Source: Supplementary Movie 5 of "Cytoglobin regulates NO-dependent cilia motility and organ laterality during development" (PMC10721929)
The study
The authors work with zebrafish embryos, using mutants of the heme protein cytoglobin 2 (cygb2) and drugs that alter nitric oxide (NO) signalling, and examine motile cilia and fluid flow in Kupffer's vesicle (KV), the fluid-filled left-right organizer of the fish embryo.

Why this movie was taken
It is one of a set of bead-tracking movies comparing KV flow between genotypes and drug treatments. This one is a live wild-type embryo treated with the NO scavenger cPTIO (500 µM). FITC-labelled fluorescent beads (0.5 µm) were injected into the KV lumen at the 8–10 somite stage and imaged by spinning disc confocal microscopy with a 25X objective. Single panel: bead fluorescence is white on black; coloured dots mark individual manually tracked beads and coloured lines their paths. Cilia are not labelled and the KV boundary is not drawn. Recorded at 100 frames/s; this file has only 12 frames, and their real spacing is not given. No clock or scale bar is visible.

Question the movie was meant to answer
How do beads in the KV move, in speed and direction, when NO is scavenged in a wild-type embryo?

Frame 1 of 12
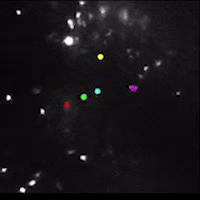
Kupffer's vesicle is a small, fluid-filled sac in the zebrafish tailbud, enclosed by epithelial cells that each extend a single cilium, motile in most cells, into the lumen. In normal embryos, known from other work, dynein motors make these cilia whirl. A surplus on the dorsal roof, helped by dorsal tilt of equatorial cilia, sends the fluid counter-clockwise when viewed dorsally, and their anterior clustering makes flow fastest there (PMC4980428). Lining cells sense this asymmetry, probably partly through the cation channel Pkd2, and dand5 falls on the left, so that Nodal signalling becomes left-sided (PMC8047213).

Here cPTIO removes NO from an otherwise wild-type embryo. Cytoglobin is a heme protein that consumes or generates NO depending on oxygen (PMC9495915), and in mouse trachea NO raises ciliary beat frequency through soluble guanylate cyclase and cGMP (PMC8008965). If KV cilia need NO, the drug should weaken or disorganize the flow. The cilia are unlabelled, so the beads report their combined output.

Five tracked beads are suspended in a dark central region that is probably the lumen. Sharp beads and hazy clumps around it may be stuck to the lining or lie outside the vesicle. No paths have formed yet, so this frame gives starting positions only and cannot show whether the fluid is moving.

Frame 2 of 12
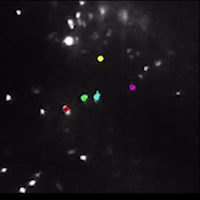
The fluid in Kupffer's vesicle still moves after NO scavenging, but this first step is uneven. The beads on the surrounding tissue keep their places, so the tracked beads' shifts are not explained by the embryo drifting. The middle bead of the central row moves about one bead image away from the bright clump, while its neighbour barely moves and the bead nearest the clump creeps the same way. The marker on the row's end bead shifts nearly as far as the middle bead, but bead fluorescence now shows on both sides of it, so that step is uncertain: the bead may have moved during the exposure, or two beads may overlap. The far-side bead's marker edges inward, but only toward where its bead image already lay, so no return flow on that side is shown.

Such different speeds in close neighbours do not look like one coherent vortex. Weak or poorly coordinated cilia could cause this, though beads at different depths would also sample different flow, and Brownian motion could account for the smallest shifts. One step cannot separate these, and without the frame interval it cannot show that cPTIO slowed the flow.

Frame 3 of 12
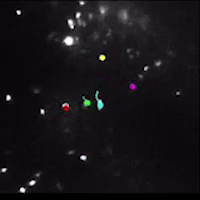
Fluid in the vesicle now carries two neighbouring beads together, as a cilia-driven current would. The middle bead speeds up, moving about one and a half bead widths away from the clump and swinging toward the far-side bead, and its neighbour, almost still before, follows on a roughly parallel but shorter path. This weakens my earlier point that close neighbours disagree, because at least this part of the lumen shares a current. Beads on the surrounding tissue stay put, so the drift is real.

The flow remains uneven. The bead at the row's end has stalled or slipped slightly back, the one nearest the clump makes a short sideways step, and the one on the far side is nearly still. The clump-side bead's step does not fit a single rotation with the others.

Fluid at this scale has essentially no inertia, so a bead speeds up only when local ciliary drive changes or it enters faster fluid, perhaps at another depth. Patchy beating after NO loss is possible, but this step alone does not show it; the smallest steps could be Brownian.

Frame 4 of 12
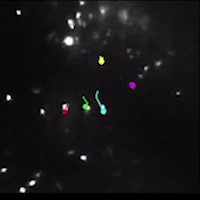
The current in the NO-scavenged vesicle looks more coherent: four of the five tracked markers move away from the clump side, while the far-side bead barely shifts. The middle bead is still fastest, advancing a little over one bead width and holding the slanted course it took up in the previous step. Its neighbour covers a little over half that distance but veers slightly outward, and the clump-side bead about half. The row's end bead's marker resumes the same course, although it sits ahead of the bead image, so its step is uncertain.

The clump-side bead now fits a shared current better than I thought, and the middle bead's three steps differ only modestly in length. A broad current with faster and slower streamlines at different positions or depths is therefore more likely than purely patchy flow. The far-side bead's tiny step could be Brownian or tracking error, so it does not yet supply the returning side of a loop. Without the view's orientation and the frame interval, neither normal handedness nor slowing by cPTIO can be judged.

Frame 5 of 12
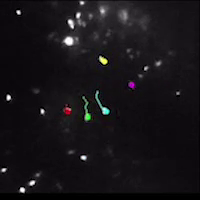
Flow in the NO-scavenged vesicle stays directed, but the fast current is no longer where it was. The middle bead, until now the fastest, slows to about half a bead width and turns sideways toward the far-side bead. Its neighbour surges nearly two bead widths away from the clump, its longest step so far. The row's end bead shifts inward toward its neighbour without its marker advancing, its image now meeting the marker. The far-side bead's shift is within tracking error; over three steps it has crept less than half a bead width toward the clump side.

The middle bead's bend and the far-side bead's slow creep could be two sides of a loop, though the creep is no larger than Brownian motion. The clump-side bead, however, moves sideways toward the far side, against the return a single rotation would need there. Fluctuating or poorly coordinated ciliary drive after NO loss could make neighbours trade speeds, but so could beads changing depth, and manual tracking adds error to small steps. Slowing by cPTIO remains unproven.

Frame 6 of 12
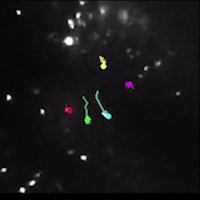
Ciliary drive still pushes a current through the middle of the NO-scavenged vesicle. The clump-side bead drops its sideways course and moves about one bead width away from the clump, alongside the middle bead, which speeds up again, and its neighbour, which slows to about half a bead width. The middle bead's image lags its marker, so its true step is probably shorter than drawn. The clump-side bead's turn weakens my last objection to a single loop, which rested on one small sideways step.

The far-side bead, however, shifts inward toward the middle bead, and the row's end bead edges inward too. Over five steps, the middle bead and its neighbour have travelled about four bead widths, while these two flanking beads have netted only about one. That contrast suggests directed transport beside slow, wandering fluid. The slow beads could lie near a vortex centre, at another depth, or near weakly beating cilia; Brownian motion and manual tracking error also matter at this scale. A cPTIO effect still needs the control.

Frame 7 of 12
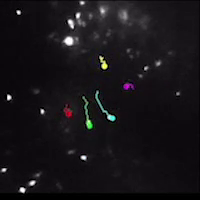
Cilia in the NO-scavenged vesicle still drive a directed current along one side of the lumen, where the middle bead and its neighbour each advance nearly one bead width. The middle bead's image partly catches up with its marker, supporting a real step, and its path keeps bending toward the far-side bead. The row's end bead also joins this course, by about half a bead width.

The far-side bead has now reversed: after creeping toward the clump side and then inward, it moves inward and away from the clump, tracing a small hook. My reading of it as the return limb of a loop therefore looks weak. It could instead be circling slowly near a vortex centre, since its hook and the middle bead's bend turn in the same sense, but its steps are small enough for Brownian motion. The clump-side bead nearly stalls, shifting slightly sideways, so its brisk advance was not sustained. Probably ciliary thrust reaches these positions or depths unequally, whether or not cPTIO is the cause.

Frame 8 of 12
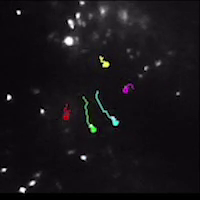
Fluid on one side of the NO-scavenged vesicle keeps the same current running. The middle bead and its neighbour each advance by about one bead width. The middle bead swings back from its sideways course to head more directly away from the clump, while the neighbour bends toward the far-side bead's flank, so the two now run nearly parallel. Matching headings support a locally shared stream rather than a shared bend, and both bead images trail their markers, so the true steps are probably shorter than drawn.

The far-side bead extends its hook by about half a bead width, now moving away from the clump. That consistent turning makes pure Brownian wandering less likely, but its heading matches the fast pair's instead of opposing it, so I was wrong to treat this bead as a return limb; slow local swirling is possible.

The row's end bead drifts away from the clump but outward, while the clump-side bead steps sideways and slightly back. Uneven ciliary thrust or differing depths could explain this divergence; neither demonstrates a cPTIO effect.

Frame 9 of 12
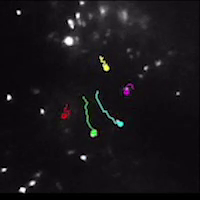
The central current in the NO-scavenged vesicle keeps running, but its streamlines spread apart. The middle bead moves about four-fifths of a bead width and turns sharply toward the far-side bead's flank, while its neighbour goes a little over half a bead width nearly straight away from the clump, its image sitting on its marker and slightly to the outer side. The parallel course of the last step was therefore brief.

The clump-side bead resumes moving away from the clump, giving its zigzag a net drift with the current. The far-side bead's hook advances slightly and still turns in the same sense as the middle bead, counter-clockwise in this view, which fits slow curved flow on that side. The row's end bead slips outward and slightly back, a step small enough for Brownian motion.

Ciliary thrust probably supports curved flow mainly on one side, with weak drive or different depths elsewhere. With the view's orientation unknown, normal handedness cannot be judged, and a cPTIO effect does not follow from this step.

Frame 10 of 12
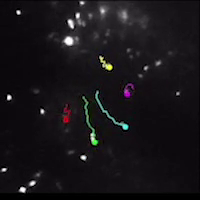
The curved current in the NO-scavenged vesicle keeps going. The middle bead advances almost one bead width and its image catches up with its marker, confirming the movement. Its neighbour's marker jumps more than one and a half bead widths away from the clump, but its smeared image lags behind, so that apparent surge is partly tracking error.

The row's end bead drops its outward drift and moves about half a bead width with the stream, so the divergence I stressed earlier was not sustained. The far-side bead extends its hook by about a third of a bead width, holding the slight outward slant of its last step. The clump-side marker shifts sideways, though its image scarcely follows.

Over nine steps the two fast markers have each gained between seven and eight bead widths, the neighbour's image rather less, against about one and a half to two and a half for the others. Ciliary drive therefore probably sustains directed flow in one region, with slower fluid around it. No bead has completed a circuit, so a vesicle-wide vortex is not shown.

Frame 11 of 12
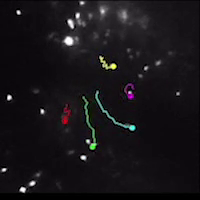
Curved flow continues around the far-side bead's region. The middle bead advances a little over one bead width, now almost straight sideways past that bead's flank. The far-side bead itself turns outward by about half a bead width, and its image shifts too; its path has curled through more than half a counter-clockwise turn in this view, although the hook stays open by more than a bead width. Both fit a slow swirl with its centre near the far-side bead, and this repeated turning makes Brownian motion alone less likely.

The rest of the fluid does not follow. The neighbour bends outward, and the bead image there lies about a bead width farther outward than its marker. If it is the same bead, its stream is splitting from the middle bead's. The clump-side bead moves sideways toward the far side, opposite to what that swirl predicts there, and the row's end bead barely moves. Ciliary thrust is probably spatially uneven, or the beads lie at different depths; neither can be pinned on NO loss from these paths alone.

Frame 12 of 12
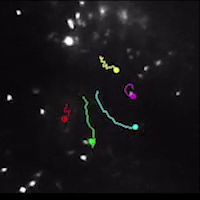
Fluid in the NO-scavenged vesicle is still moving as the movie ends, but only part of it follows the swirl. The middle bead advances about half a bead width and its course tips slightly back toward the clump side, while the far-side bead again edges outward; both continue the same counter-clockwise turn in this view. The neighbour's marker jumps back, yet its bead image drifts slightly farther outward, so this is probably a tracking correction, not reversed flow. The clump-side bead moves nearly one bead width toward the far-side bead, inward across the expected swirl and not around it.

Over eleven steps the middle bead has gained about nine bead widths, the clump-side bead between three and four, and the far-side bead little more than one. Directed flow therefore survives cPTIO but is uneven, and no bead completes a circuit. In the study's untreated wild-type movie, beads on opposite flanks move in opposite directions around one shared counter-clockwise loop. The contrast fits weakened or poorly coordinated cilia after NO loss, but differing depths would also fit, and one embryo of each kind cannot settle it.

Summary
Motile cilia lining Kupffer's vesicle push fluid around its lumen. In normal embryos, from other work, this flow is counter-clockwise seen dorsally (PMC4980428) and helps set left from right through dand5 and Nodal (PMC8047213). Here cPTIO scavenges NO, which may tune ciliary beating through cGMP, as it does in mouse trachea (PMC8008965). Frame numbers are the only times available.

In frames 1–4 the middle bead and its neighbour move away from the bright clump while beads around the lumen stay put, so fluid is moving, not the embryo. In frames 5–9 the middle bead, with wavering steps, curves toward the far-side bead, which traces a small hook. In frames 10–12 the middle bead runs past the far-side bead's flank and the hook turns outward, both counter-clockwise in this view. Meanwhile the neighbour's image drifts outward and the clump-side bead crosses toward the far side. Net displacement reaches about nine bead widths for the middle bead and over seven for its neighbour, but only one to three and a half for the slow beads.

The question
Beads still show directed movement after NO scavenging, so KV flow is not abolished. Speed is uneven: two beads travel far while the clump-side, row-end and far-side beads gain little (compare frames 1, 7 and 12). Direction is mixed: frames 7–12 support a local counter-clockwise swirl, but the clump-side bead opposes it in frame 11 and crosses it in frame 12, and no bead makes a circuit.

The study's untreated wild-type movie looks different. Many beads share one counter-clockwise loop, opposite flanks move opposite ways, and some return close to their starting points within ten seconds. Its tracked beads cover a median of about 6 image units per new picture (roughly one second), against about 3.5 here and 2 in the cygb2 mutant movie. This agrees with slower, less complete circulation under cPTIO, but only if spacing and magnification match, which this movie does not state. Absolute speed therefore cannot be given, and one embryo per condition is no test. Handedness is also open: lettering in the companion bead movies is mirrored, and this one has no lettering or anatomical axis to check.

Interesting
The far-side bead travels about three and a half bead widths around an open hook (frames 4–12) whose ends stay more than a bead width apart. Successive steps point in related directions more than shuffled headings would, so it may mark a small, off-centre vortex core. Confidence is moderate for turning, low for a core, because its marker often sits ahead of its image. Dense bead tracking through the full depth, with the vesicle wall labelled, would test this.

Two neighbours share a stream, then separate (frames 9–12). Fluid may divide near the wall or between depths; unequal ciliary thrust is another possibility. The separation is fairly certain if the image beside the neighbour's marker is the same bead; the cause is not. Three-dimensional tracking with labelled cilia would test it.

The clump-side and row-end beads zigzag, and successive steps are uncorrelated, whereas the middle bead's strongly agree. A free 0.5 µm bead in water should diffuse about 2 µm in a second, so if frames are about a second apart, Brownian motion could produce most of the zigzag; jostling by nearby cilia or manual tracking could add to it. The clump-side bead's net drift is less easily explained this way. Confidence is low. Automated tracking of every recorded frame, with beads in embryos with immotile cilia giving the Brownian baseline, would test it.

